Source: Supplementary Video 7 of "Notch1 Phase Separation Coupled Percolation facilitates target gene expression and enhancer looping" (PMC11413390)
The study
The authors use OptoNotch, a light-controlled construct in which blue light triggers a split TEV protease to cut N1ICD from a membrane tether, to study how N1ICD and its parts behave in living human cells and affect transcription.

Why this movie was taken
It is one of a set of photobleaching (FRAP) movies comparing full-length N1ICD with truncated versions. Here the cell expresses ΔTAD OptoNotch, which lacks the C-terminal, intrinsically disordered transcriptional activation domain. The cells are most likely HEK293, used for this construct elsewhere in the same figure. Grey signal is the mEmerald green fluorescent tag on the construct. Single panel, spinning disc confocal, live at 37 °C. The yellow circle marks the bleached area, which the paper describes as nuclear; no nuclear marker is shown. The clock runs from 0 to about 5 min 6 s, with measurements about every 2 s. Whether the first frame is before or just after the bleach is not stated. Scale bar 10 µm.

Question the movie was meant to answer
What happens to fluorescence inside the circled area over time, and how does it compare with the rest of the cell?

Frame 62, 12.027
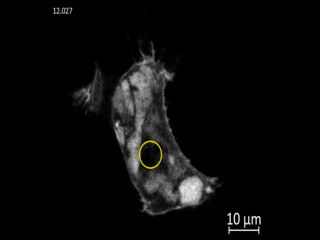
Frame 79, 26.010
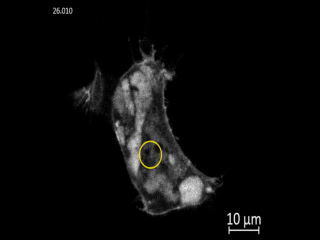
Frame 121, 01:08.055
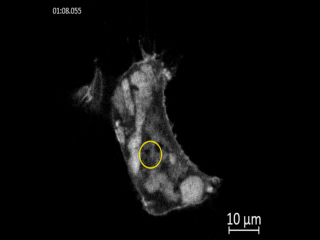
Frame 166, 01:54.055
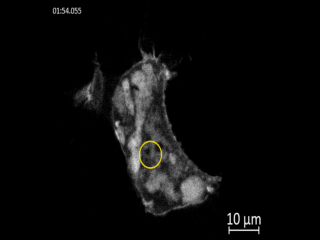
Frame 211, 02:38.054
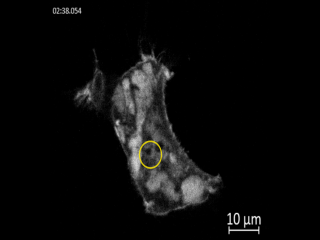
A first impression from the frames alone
An almost unbleached body drains toward the depleted pool's level yet stays much brighter than it. Seen: the round body loses only about 6% by the first dark image, then falls over tens of seconds (half-time roughly 25 s) to about 70% of its start and levels off. The lobed body next to it gains, and whole-cell signal holds. Throughout, the round body stays clearly brighter than the pool. Inference: the construct exchanges across its edge while a concentration difference is maintained, as in a compartment that retains or actively imports the protein, or a condensed phase. Simple trapping does not fit. A tagged N1ICD fragment is probably too large for fast passive passage through nuclear pores (established knowledge, exact construct size not given), so this speed would be informative if the body is nuclear. An open cytoplasmic lobe linked by a narrow neck is a plainer alternative.

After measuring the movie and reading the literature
Bright body dims slowly after nearby bleaching
In one filmed cell, a bright round body about 8 µm wide outside the bleached spot lost about 28% of its remaining glow, mostly within a minute or two, most simply because tagged protein moves between it and the bleached region, though its exchange partner and whether it is nuclear were not identified.

What could not be tested comes first. This is one body in one cell (n = 1), with no nuclear marker, no reverse bleach, no z-stack and no unbleached ΔTAD control. The body's identity and its exchange partner are therefore open.

What is seen is solid. A bright round body about 8 µm across, outside the bleached circle, loses 6% by the first bleached image and then declines with a half-time of 26.6 s to 68% of its starting level. The pixels are not clipped. For the first minute area and edge sharpness hold, the apical mass is flat and the equally bright left body gains, so defocus and imaging bleach do not explain the main fall. After roughly 100-150 s, drift and falling sharpness weaken the numbers. The lobed neighbour regains signal only on its left; the part nearest the round body does not.

The simplest cause is exchange of mobile protein with depleted surroundings, as in a FLIP experiment. The bleach depleted a region much larger than the circle, and the body lost far less than the adjoining lobe at first. I put this at about 80%, inferred rather than directly tested.

Evidence against a stronger claim: of five candidate partners, only the upper pool fits with its pre-bleach ratio fixed and predicts later images well. The lobe and circle predict poorly, the right cytoplasm and apical mass fail, and with a free ratio the right cytoplasm predicts best. A plain exponential with no partner fits equally well. The body does stay brighter than its surroundings, but the data do not show that its original ratio is restored, nor why contrast persists. Accessible volume (PMC3158749) and nuclear enrichment with passive exchange (PMC5780497) are both known ways. A gradient inside the body was too small and inconsistent to reveal a neck.

Repeats are weak. In Movie 8 one of three unbleached nucleus-like bodies loses diffuse signal, but its sharpness changes too; Movie 2 shows nothing comparable. Neither carries ΔTAD.

The paper reports high ΔTAD mobility from the bleached region only. Fig 6L shows dimmer surroundings without comment, and Fig 3 concerns full-length foci. Here the circle reaches about 58% of its start against a reported 95% mobile fraction; pool depletion may contribute, but the paper's normalisation was not established. A real, ordinary effect of modest interest.

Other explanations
1. Nucleus or nuclear lobe with pore transport (~45% within exchange). For: the construct keeps an NLS (Fig 6E) and is described as diffuse nuclear. Against: no dark nucleoli, flat-bottomed shape at the cell edge. Needed test, unavailable: nuclear marker and transport block.
2. Cytoplasmic lobe with a narrow neck (~45% within exchange). For: residual signal (~93 against 42-60 in true gaps) between lobe and body, which blur could make. Lobe-facing side faster than the far side (21 vs 35 s). Against: the top side is fastest (19 s), the gradient is only 2-3% per 7 px and reverses late, and the lobe part nearest the body does not gain. The unregistered apical control shows larger gradients from motion.
3. Condensed phase (~10% within exchange). Against: ~8 µm, irregular; the paper reports zero foci per nucleus for ΔTAD.
4. Focus, shape change or photofading (~15% overall). Against in the first minute: checks and flat in-cell controls. For later times: area and sharpness fall after ~100-150 s. Brightness-dependent fading is opposed by the equally bright left body gaining.
5. Stray bleaching light (<5%): cannot explain loss continuing after the bleach.

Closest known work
Nearest: PMC5780497 (opened in passages): FLIP of eGFP with a membrane-permeability model; delayed nuclear loss while the nucleus stays brighter despite passive passage. Same: a bright compartment loses signal slowly to a bleached one and stays brighter. Differs: eGFP, repeated bleaching, segmented nuclei.
PMC3557157 (opened in passages): loss outside the bleach spot reports continuity between compartments; nuclear loss is barrier-limited. Same principle, different protein.
PMC3158749 (opened in passages): uneven equilibrium fluorescence modelled as accessible volume. Shows contrast can persist without retention; not tested here.
PMC3365919 (abstract only): escape through a narrow neck in dendritic spines.
PMC11413390 (source, opened): recovery in the bleached region only.
Left as new: only that such loss is visible for one unidentified body with a ΔTAD Notch1 fragment.

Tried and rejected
My earlier reading that the body returns to its pre-bleach ratio: narrowed, because it holds for the upper pool only and a partner-free exponential fits as well. Within-body gradient as proof of a neck: rejected as small and inconsistent. Movie 8 as a clean repeat: rejected, 1 of 3 bodies and focus not excluded. Saturation: rejected. Focus and imaging bleach: rejected for the first minute only. Mass balance: body loses ~24.5k units while the middle region gains ~44.6k; not closed, one optical plane. Unknown background offset: -10 to +20 levels leaves body/lobe similar, shifts body/pool and body/circle.

